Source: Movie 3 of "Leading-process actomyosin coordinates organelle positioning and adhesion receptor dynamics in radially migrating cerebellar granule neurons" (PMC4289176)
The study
The authors culture cerebellar granule neurons from postnatal day 7 mice, introduce fluorescent probes by nucleofection, and film the cells migrating along glial fibres to study how organelles, cell contacts and the actomyosin cytoskeleton behave. A migrating neuron has a cell body (soma), a leading process extended in the direction of migration, and a trailing process behind.

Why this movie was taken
It is part of the basic description of the Golgi apparatus and F-actin in untreated neurons; no drug is added. Red is TFP-Lifeact, a reporter of F-actin (the paper calls it dynamic F-actin); green is GalNAcT2-YFP, a Golgi marker, which looks yellow where it overlaps red. The nucleus and the glial fibre have no marker of their own. Single panel, spinning disk confocal, one frame every 3 min for 2 h 6 min; the printed clock (hours:minutes:seconds) runs from 00:22:51 to 02:28:51. Scale bar 10 µm.

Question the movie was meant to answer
How are F-actin and the Golgi distributed in the neuron over time, and how do they relate to each other and to any movement of the cell body?

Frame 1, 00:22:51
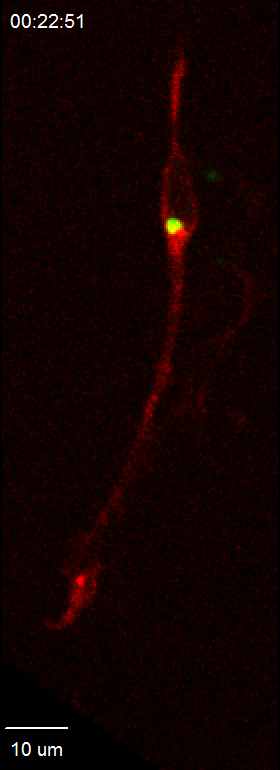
This granule neuron is polarised for gliding along a glial fibre, though a single frame cannot show whether it is moving. Its spindle-shaped soma, about 12 µm long, has a Lifeact-poor interior that is probably the nucleus, bounded by a thin actin cortex. From one pole a process runs roughly 65 µm to a broadened, actin-rich tip that resembles a growth cone; from the other a process of about 15 µm extends. The longer one is probably the leading process, since the Golgi, a single compact body marked by GalNAcT2, sits at its base against the presumed nucleus. F-actin is concentrated there too, partly overlapping the Golgi and filling the neck just ahead of it, then continues unevenly down the shaft with small denser patches.

In other work on migrating neurons, the centrosome and Golgi often advance into the leading process before the nucleus follows in a saltatory step, with actomyosin and microtubule motors supplying force. Whether myosin mainly pulls from the front or squeezes from behind has been debated. At this moment actin is denser on the Golgi side of the soma than around its opposite end, which suits a front-biased arrangement but does not demonstrate force. The movie will test whether Golgi, actin and soma move in sequence or together.

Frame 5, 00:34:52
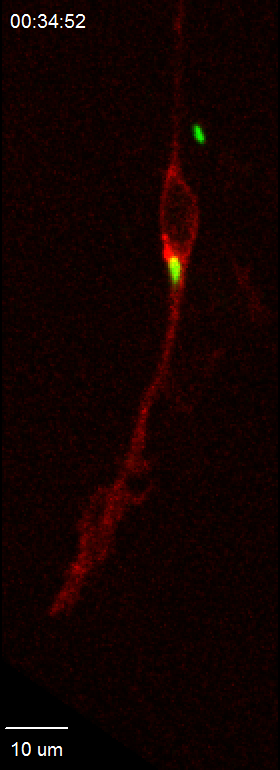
The neuron is migrating toward its longer process, confirming that as the leading process, and its Golgi moves in steps. GalNAcT2 advances about 2.5 µm in the first 3 min as the soma also shifts forward, creeps for about 6 min, then jumps about 3.4 µm into the process neck and elongates while the soma barely moves. This last step fits Golgi-first advance. Either microtubule motors or myosin II-driven forward actin flow, which helps position the centrosome in these neurons (PMC5331215), could pull it; this movie reports neither.

F-actin at the soma front reorganises too: Lifeact no longer fills the neck ahead as densely, and its brightest patch now lies beside and behind the Golgi, against the presumed nucleus. Contraction there could help drive either organelle, but Lifeact cannot show force. The leading tip spreads, remodels and draws back about 2 µm, so the soma is closing on it. The trailing process was longer than I estimated, or has grown: it now leaves the field, an actin-rich segment having moved away from the soma.

A separate Golgi-marked body, probably a neighbour's, travels the opposite way, arguing against stage drift.

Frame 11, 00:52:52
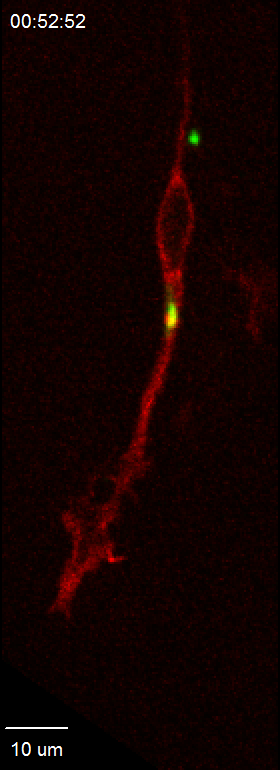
The Golgi is pulling ahead of a nearly stalled soma, so the two are uncoupling. The GalNAcT2 body moves about 7 µm farther into the leading process, mostly in two steps of about 2 µm each around the middle of the interval and a smaller one at the end, with a slight early reversal. The soma shifts forward about 1.5 µm in the first 3 min; its rear then holds while its front tapers, opening a gap of several micrometres between Golgi and presumed nucleus.

The dense F-actin does not simply ride with the Golgi. It remains at the soma front, flanks the Golgi's rear, becomes a band across the neck, then streams forward and disperses through a slightly wider neck, while Lifeact overlaps the Golgi more. This may be actin turnover or flow, perhaps preparing nuclear entry; microtubule motors could still pull the Golgi.

The leading tip keeps remodelling without net advance. The neighbour's Golgi reverses direction, so it is a poor drift reference; the stationary tip is better.

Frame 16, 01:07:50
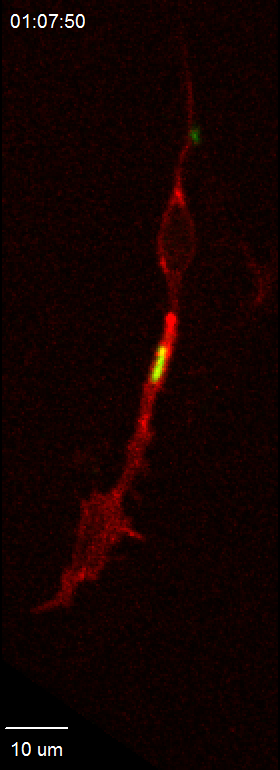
The neuron keeps sending its Golgi ahead while its soma follows more slowly, and F-actin condenses between them. After a slight early backward shift of both, GalNAcT2 quickens over the next 9 min and ends about 8 µm farther along the leading process. The soma is no longer stalled: from about 00:56 it creeps forward, for a net gain of roughly 3 µm, so the gap still widens.

Lifeact first brightens in the shaft ahead of the Golgi, with brief side protrusions, then gathers into a dense rod behind and beside it, while the neck next to the soma becomes thin and actin-poor. Over the last 3 min the rod's rear edge advances about as far as the Golgi, so the two now travel together more closely than before. Forward actin flow, local assembly, or both could produce this.

Contraction there would probably pull on the neck and soma, but a smaller actin focus at the soma's rear leaves pushing possible. The leading tip still makes no net advance.

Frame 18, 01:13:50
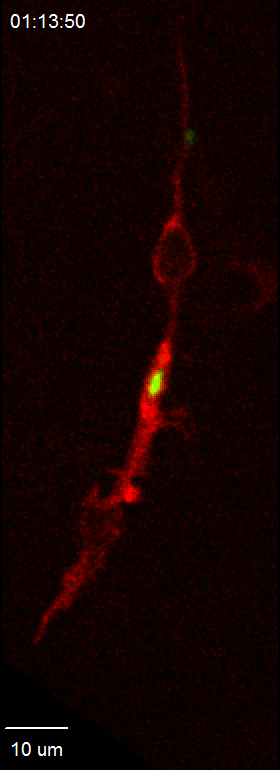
The soma now keeps pace with the Golgi, so their separation stops growing clearly. Both move about 3 µm along the leading process; GalNAcT2 covers most of its distance in the first 3 min and shortens because its rear catches up, while the presumed nucleus advances steadily. The soma's rear gains more than its front, so the spindle becomes rounder. Lifeact thickens at the trailing pole midway, then thins as that pole draws in, which suits rear contraction but could equally be passive retraction; a pull from ahead remains possible.

F-actin is redistributed around the Golgi. The dense rod behind it shortens and dims by the end, as Lifeact intensifies just ahead, near new branched side protrusions, and a bright focus forms where the shaft meets the broad distal region. Flow past the Golgi or fresh assembly could explain this.

That distal region narrows and dims, and its tip extends about 5 µm in the last 3 min, its first clear advance, though it may prove transient.

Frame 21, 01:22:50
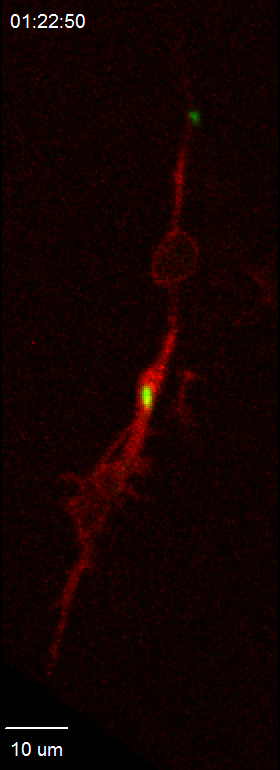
The neuron pauses its body transport while its leading process keeps extending. GalNAcT2 advances about 2 µm in the first 3 min, then almost stops. The soma moves forward with it by nearly as much, then slips back by 01:19 and ends with no clear net gain. Its keeping pace with the Golgi was therefore brief, and the gap widens by about 2 µm.

F-actin shifts from ahead of the Golgi to a dense mass around and behind it by 01:16, then dims there by the end. The Golgi stalls while this mass is still bright, so actin accumulation alone does not predict its advance. At the soma's rear, Lifeact flares at 01:19 just as the soma slips back, then thins as the soma rounds, leaving a denser segment in the trailing process. That rear focus therefore did not produce an effective push; it may instead reflect tension from the trailing process.

The leading tip gains another 5–6 µm in two steps, so its advance was not transient. Behind it, the broad region spreads and branches, probably exploring adhesion sites.

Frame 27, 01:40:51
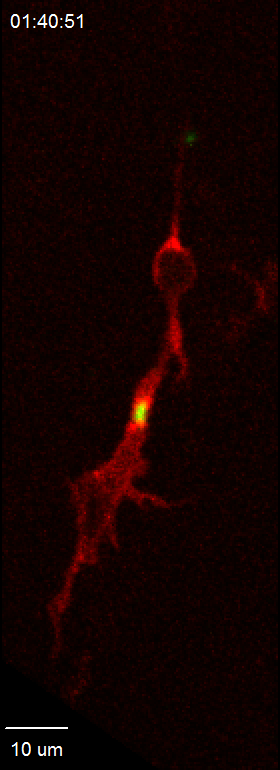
The two-part transport resumes: the Golgi advances first, then the leading process and the soma draw toward each other. GalNAcT2 holds for 3 min, advances about 5 µm in uneven steps by 01:37, then retreats about 2 µm. The soma edges forward by under 1 µm, slips back by 01:34, then gains about 2 µm, so a gap that had widened to about 27 µm closes to about 23 µm. Opposite movements argue against drift. During the retreat the broad distal region and the tip slide back about as far as the Golgi, which suits shortening of the whole leading process better than motor reversal moving the Golgi alone.

F-actin now brackets the soma. Lifeact in the trailing process fades while a wedge builds at the soma's rear from 01:31, first as the soma slips back and then as it advances, so it could report backward tension or a push. In other work on granule neurons, F-actin did not accumulate behind the nucleus and rear pushing forces were not detected (PMC7490296). The formerly actin-poor neck fills late, as a side branch there shortens, so front pulling remains possible. Around the Golgi, Lifeact mostly trails it during advance, then flanks both sides.

The leading tip gains 1–2 µm by 01:25, reaching the edge of the imaged area, then loses about 4 µm by the end.

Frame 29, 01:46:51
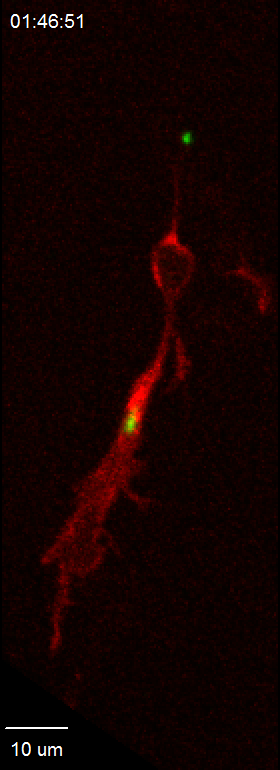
The neuron re-separates its two cargoes: the Golgi resumes its advance while the soma stops following. GalNAcT2 gains about 1 µm, then a little more, roughly recovering the earlier retreat. The soma makes no forward gain and may slip back slightly, while its front tapers toward the neck. This shape could reflect tension from ahead, but passive shape change would look similar.

The rear actin wedge persists without another forward step, which weakens the case for rear squeezing: F-actin there is not sufficient for visible propulsion. Lifeact drains from the neck, which thins, and gathers into a dense rod behind the Golgi, leaving the Golgi at its front edge. Forward flow or local assembly could explain this, so front contraction remains possible but is not yet moving the soma.

The distal leading process fills the gap between its strands into a broader sheet and shortens a long side branch, probably consolidating along the growth axis. Its tip does not advance.

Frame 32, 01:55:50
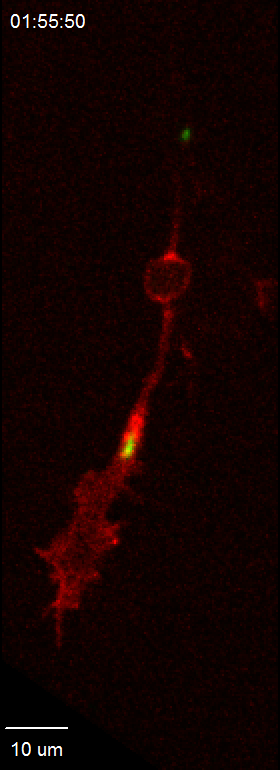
The neuron moves both cargoes forward again, with the Golgi going steadily and the soma catching up late. GalNAcT2 advances nearly 2 µm in the first 3 min, then about 1 µm per frame. The soma gains roughly 2 µm overall, over half in the last 3 min. Its rear advances more than its front, so it rounds up as in earlier steps.

F-actin behind the Golgi is more variable than Golgi movement: the rod shortens, re-extends back to a bend in the shaft by 01:52, then condenses forward onto the Golgi, overlapping it more. As it does so, the shaft straightens and the soma steps. This coincidence fits tension from ahead, probably actomyosin-based, but branch withdrawal could also straighten the shaft; the neck's side branch shrinks to a remnant.

The rear wedge flattens into a cap during the step, so a rear push also remains possible. The distal leading process sprouts short spikes while its tip stays put.

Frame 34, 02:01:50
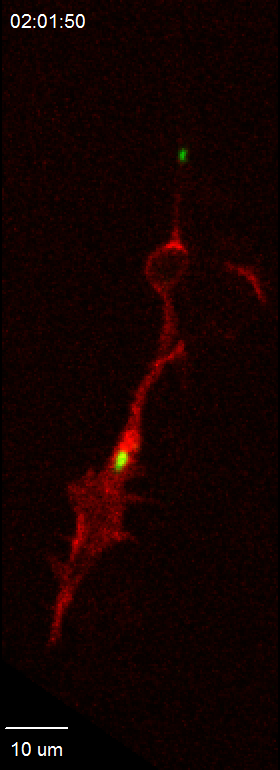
The neuron separates its cargoes again: the soma slips back about 2 µm toward the trailing process, in two similar 3-min steps, undoing its last advance. GalNAcT2 barely moves at first, then advances about 2 µm, so the gap grows by about 4 µm to roughly 31 µm. The leading tip stays put, which argues against drift.

Lifeact behind the Golgi first stretches rearward in patches as actin refills the neck, then condenses into a compact mass just as the Golgi advances and emerges at its front edge. Yet the soma does not follow, so front condensation, like the rear actin, does not guarantee a nuclear step. The rear cap sharpens into a wedge continuous with the trailing process as the soma slips back, perhaps showing backward tension there rather than a push.

The shaft bends again, kinking where the side branch meets it. That branch, which I called a remnant, may be an adhesive anchor pulling sideways. The distal sheet tapers and one edge bundles actin.

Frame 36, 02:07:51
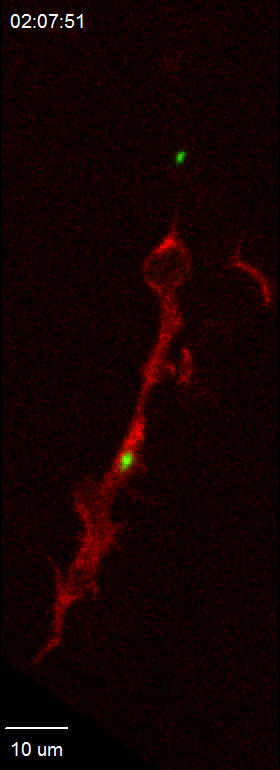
The neuron pauses transport of both cargoes while its leading process remodels. GalNAcT2 shifts less than 1 µm sideways without clear forward gain, and the soma holds its place, so the gap stays wide and last interval's backward slip has ended.

F-actin shifts away from its dense sites. The compact mass behind the Golgi elongates and dims in the last 3 min as Lifeact fills and widens the neck next to the soma; a focus shift may add to the dimming, because the Golgi dims too, but would not by itself fill the neck. Backward spread or local assembly could explain this; widening may ease later nuclear entry. The rear wedge brightens by 02:04, then spreads along one side of the soma, again without propulsion.

The shaft straightens as the side branch becomes a hooked segment beside it, barely connected in this plane. An anchor may have let go, or the branch may simply have tilted out of focus. Since the soma stays still, straightening alone is poor evidence of pulling from ahead.

Distally, the sheet narrows, and a thin tip extends about 4 µm, in the last 3 min, so process extension can proceed without body transport.

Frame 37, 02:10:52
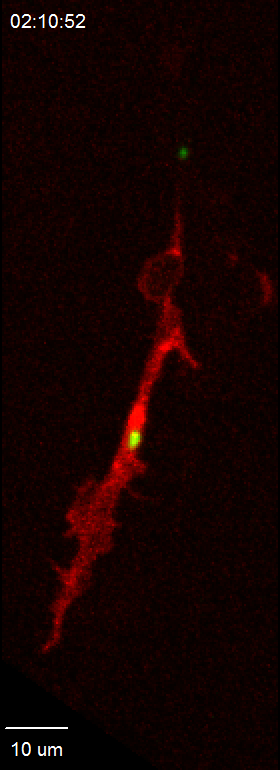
The neuron draws its two cargoes together: the Golgi slips back about 3.5 µm while the soma moves forward about 1.5 µm, closing the gap by roughly 5 µm in one 3-min step. These opposite movements argue against drift. The distal sheet and tip slide back with the Golgi by about 3 µm, so the whole leading process shortens toward the soma, perhaps because its distal adhesion is weak.

Lifeact brightens sharply into a compact mass directly behind the Golgi, overlapping its rear, as the shaft and neck also gain signal; the Golgi brightens too, so better focus may exaggerate this. The rear wedge meanwhile shrinks to a small focus at the base of a thin trailing process. Actin building up in front and thinning behind as the soma advances favours actomyosin contraction ahead of the nucleus over rear squeezing. In other work, granule neurons show a myosin II-dependent contraction centre in the proximal leading process during somal translocation (PMC7490296). A brief push between frames could also contribute, whereas motor reversal on microtubules would not readily explain the sliding sheet.

The side branch is clearly continuous with the neck, and the shaft bends where they meet. Distally, the sheet spreads and roughens, and the tip loses over half of its recent extension.

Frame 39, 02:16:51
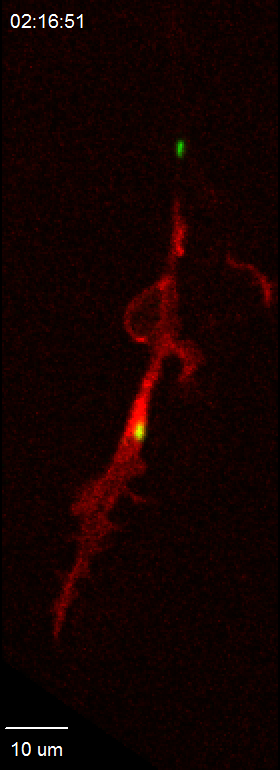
The neuron completes its largest nuclear step so far. The soma advances nearly 5 µm in 3 min, then about 2 µm, partly sideways. GalNAcT2 slips back about 1.5 µm, so the cargoes close by about 8 µm. The side-branch base hardly moves, so the soma is moving through the neck, not drifting with the stage. The presumed nucleus bulges to one side as actin-containing neck cytoplasm remains beside it, perhaps letting a bulky nucleus pass.

The dense Lifeact mass behind the Golgi persists as a tapered rod throughout, while the soma's rear cortex dims during the fast phase and its front cortex brightens. A dense segment in the trailing process brightens only afterward. This order strengthens the case for contraction ahead of the nucleus, although microtubule motors, which also move the nucleus in these neurons (PMC11310688), could pull it too. Lifeact thickens along the soma's front-side cortex, then concentrates into a focus at its front edge.

The side branch forks and then broadens. The distal sheet narrows and dims as the tip retracts another 2–3 µm, so the leading tip does not advance with this step.

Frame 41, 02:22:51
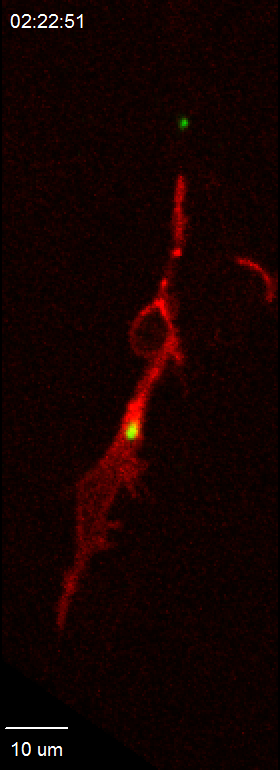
The neuron makes another nuclear step while its Golgi holds still. The soma pauses for 3 min, then advances about 3 µm, its rear and front together. GalNAcT2 shifts by less than 1 µm, so soma movement alone closes the gap, and the presumed nucleus draws level with the nearly stationary side-branch base, still bulging to one side.

Before the step, Lifeact condenses into a bright focus in the neck just ahead of the soma, while the rod behind the Golgi shortens. During the step this focus disperses into a band alongside the nucleus, and the soma's rear cortex brightens sharply. The order again suits front contraction, but 3-min sampling cannot exclude a rear squeeze, and a focus shift may exaggerate the cortical change.

The side branch shrinks to a stub as the soma arrives, perhaps clearing its path. Actin strengthens in the trailing process, and the distal sheet broadens without tip advance.

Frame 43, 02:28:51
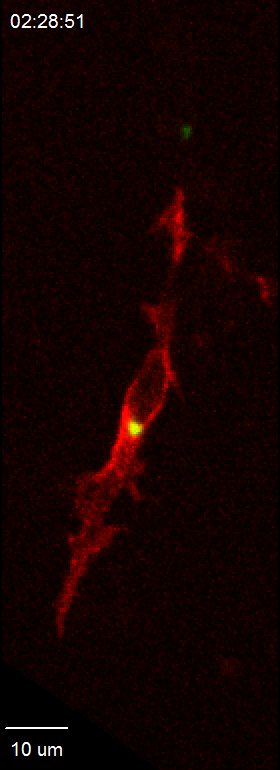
The neuron completes its two-part cycle: the soma catches up with the waiting Golgi, restoring the arrangement seen at the start. The presumed nucleus advances about 4 µm, then about 5–6 µm, the fastest movement so far, while GalNAcT2 shifts back and forth with under 1 µm net change. The leading tip barely moves, so this is translocation rather than drift. The sideways bulge realigns and lengthens into a spindle, passing most of the side-branch stub, which fits a nucleus drawn through the neck.

Lifeact first concentrates between nucleus and Golgi, continuous with both sides of the front cortex. As the soma arrives, it shifts beside and ahead of the Golgi. The rear cortex stays bright through the first 3 min and dims only with the final step, so front actomyosin probably pulls, but a rear squeeze may have helped start this run, and microtubule motors may contribute.

Behind the soma, the trailing process thins and its actin breaks into branched patches, perhaps as adhesions release. Over the whole journey the dense F-actin pool stays close to the Golgi, usually just behind it, and the neck beside the soma fills only on this last approach.

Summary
This granule neuron moves by two-part transport: its Golgi advances into the leading process, then its soma, presumably carrying the nucleus, catches up. The densest F-actin travels with the Golgi, mostly just behind it, while the neck beside the soma stays actin-poor until the last approach. At 00:22:51 the Golgi sat at the soma front. It then moved ahead in steps, faster than the creeping soma, so by 01:13:50 their centres were about 20 µm apart. Until 02:07:51 the Golgi mostly advanced while the soma paused, stepped weakly and slipped back, and the gap reached about 31 µm. By 02:10:52 the soma had moved forward as the Golgi slipped back. The soma then covered about 18 µm in 18 min, against about 13 µm in the preceding 108 min, and rejoined a nearly stationary Golgi at 02:28:51. Both had moved over 30 µm. The leading tip extended about 12 µm between 01:10 and 01:25, then gave up most of it, so its net advance was small and the leading process shortened as the soma approached. Actomyosin probably pulls from ahead of the nucleus, with microtubule motors contributing, but force was not measured.

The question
The movie answers distribution clearly and mechanism only partly. The Golgi stays compact and leads the soma (00:22:51, 01:13:50, 01:46:51). F-actin outlines the soma and extends through the processes, but its densest pool is usually in the leading process near the Golgi. This pool is dynamic: behind and ahead of the Golgi at 01:13:50, mainly behind at 01:46:51 and 02:10:52, and beside and ahead at 02:28:51. Front actin preceded the final soma steps, and rear cortex was weak during the first of them (02:16:51), favouring front pulling. In other work, granule neurons show a myosin II-dependent contraction centre in the proximal leading process during somal translocation (PMC7490296), and in this study's blebbistatin movie both Golgi and nucleus nearly stop. However, similar condensations at 01:46:51 and 02:01:50 produced no step, and rear cortex was bright during the 02:22:51 step. Lifeact reports F-actin, not myosin activity or force.

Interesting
1. The Golgi, distal sheet and tip slid backward together as the soma moved forward (01:40:51, 02:10:52). Contraction may shorten the whole leading process, with adhesion deciding which end moves. The movements are clear; the cause is moderately likely. Cutting the actin behind the Golgi by laser should make Golgi and soma recoil apart; microtubule depolymerisation would test motor reversal.

2. An actin wedge at the soma's rear was strongest while the soma stalled or slipped back (01:40:51, 02:01:50) and faded during the first fast step (02:16:51). Rear F-actin accumulation has not been found in other granule neurons (PMC7490296). It may report tension from the trailing process rather than pushing. Confidence is low to moderate: one cell. Severing the trailing process during a stall should release the soma forward if so.

3. The soma rounded during the slow phase and became a spindle again during its fastest step (02:28:51), after bulging past the side-branch base, while that branch shrank and the trailing process broke into actin patches. The nucleus may deform to pass the neck, and adhesion release may permit the fast steps. Confidence is low to moderate because nucleus, adhesions and glia are unlabelled. A histone marker with faster three-dimensional imaging, plus adhesion probes, would test both.

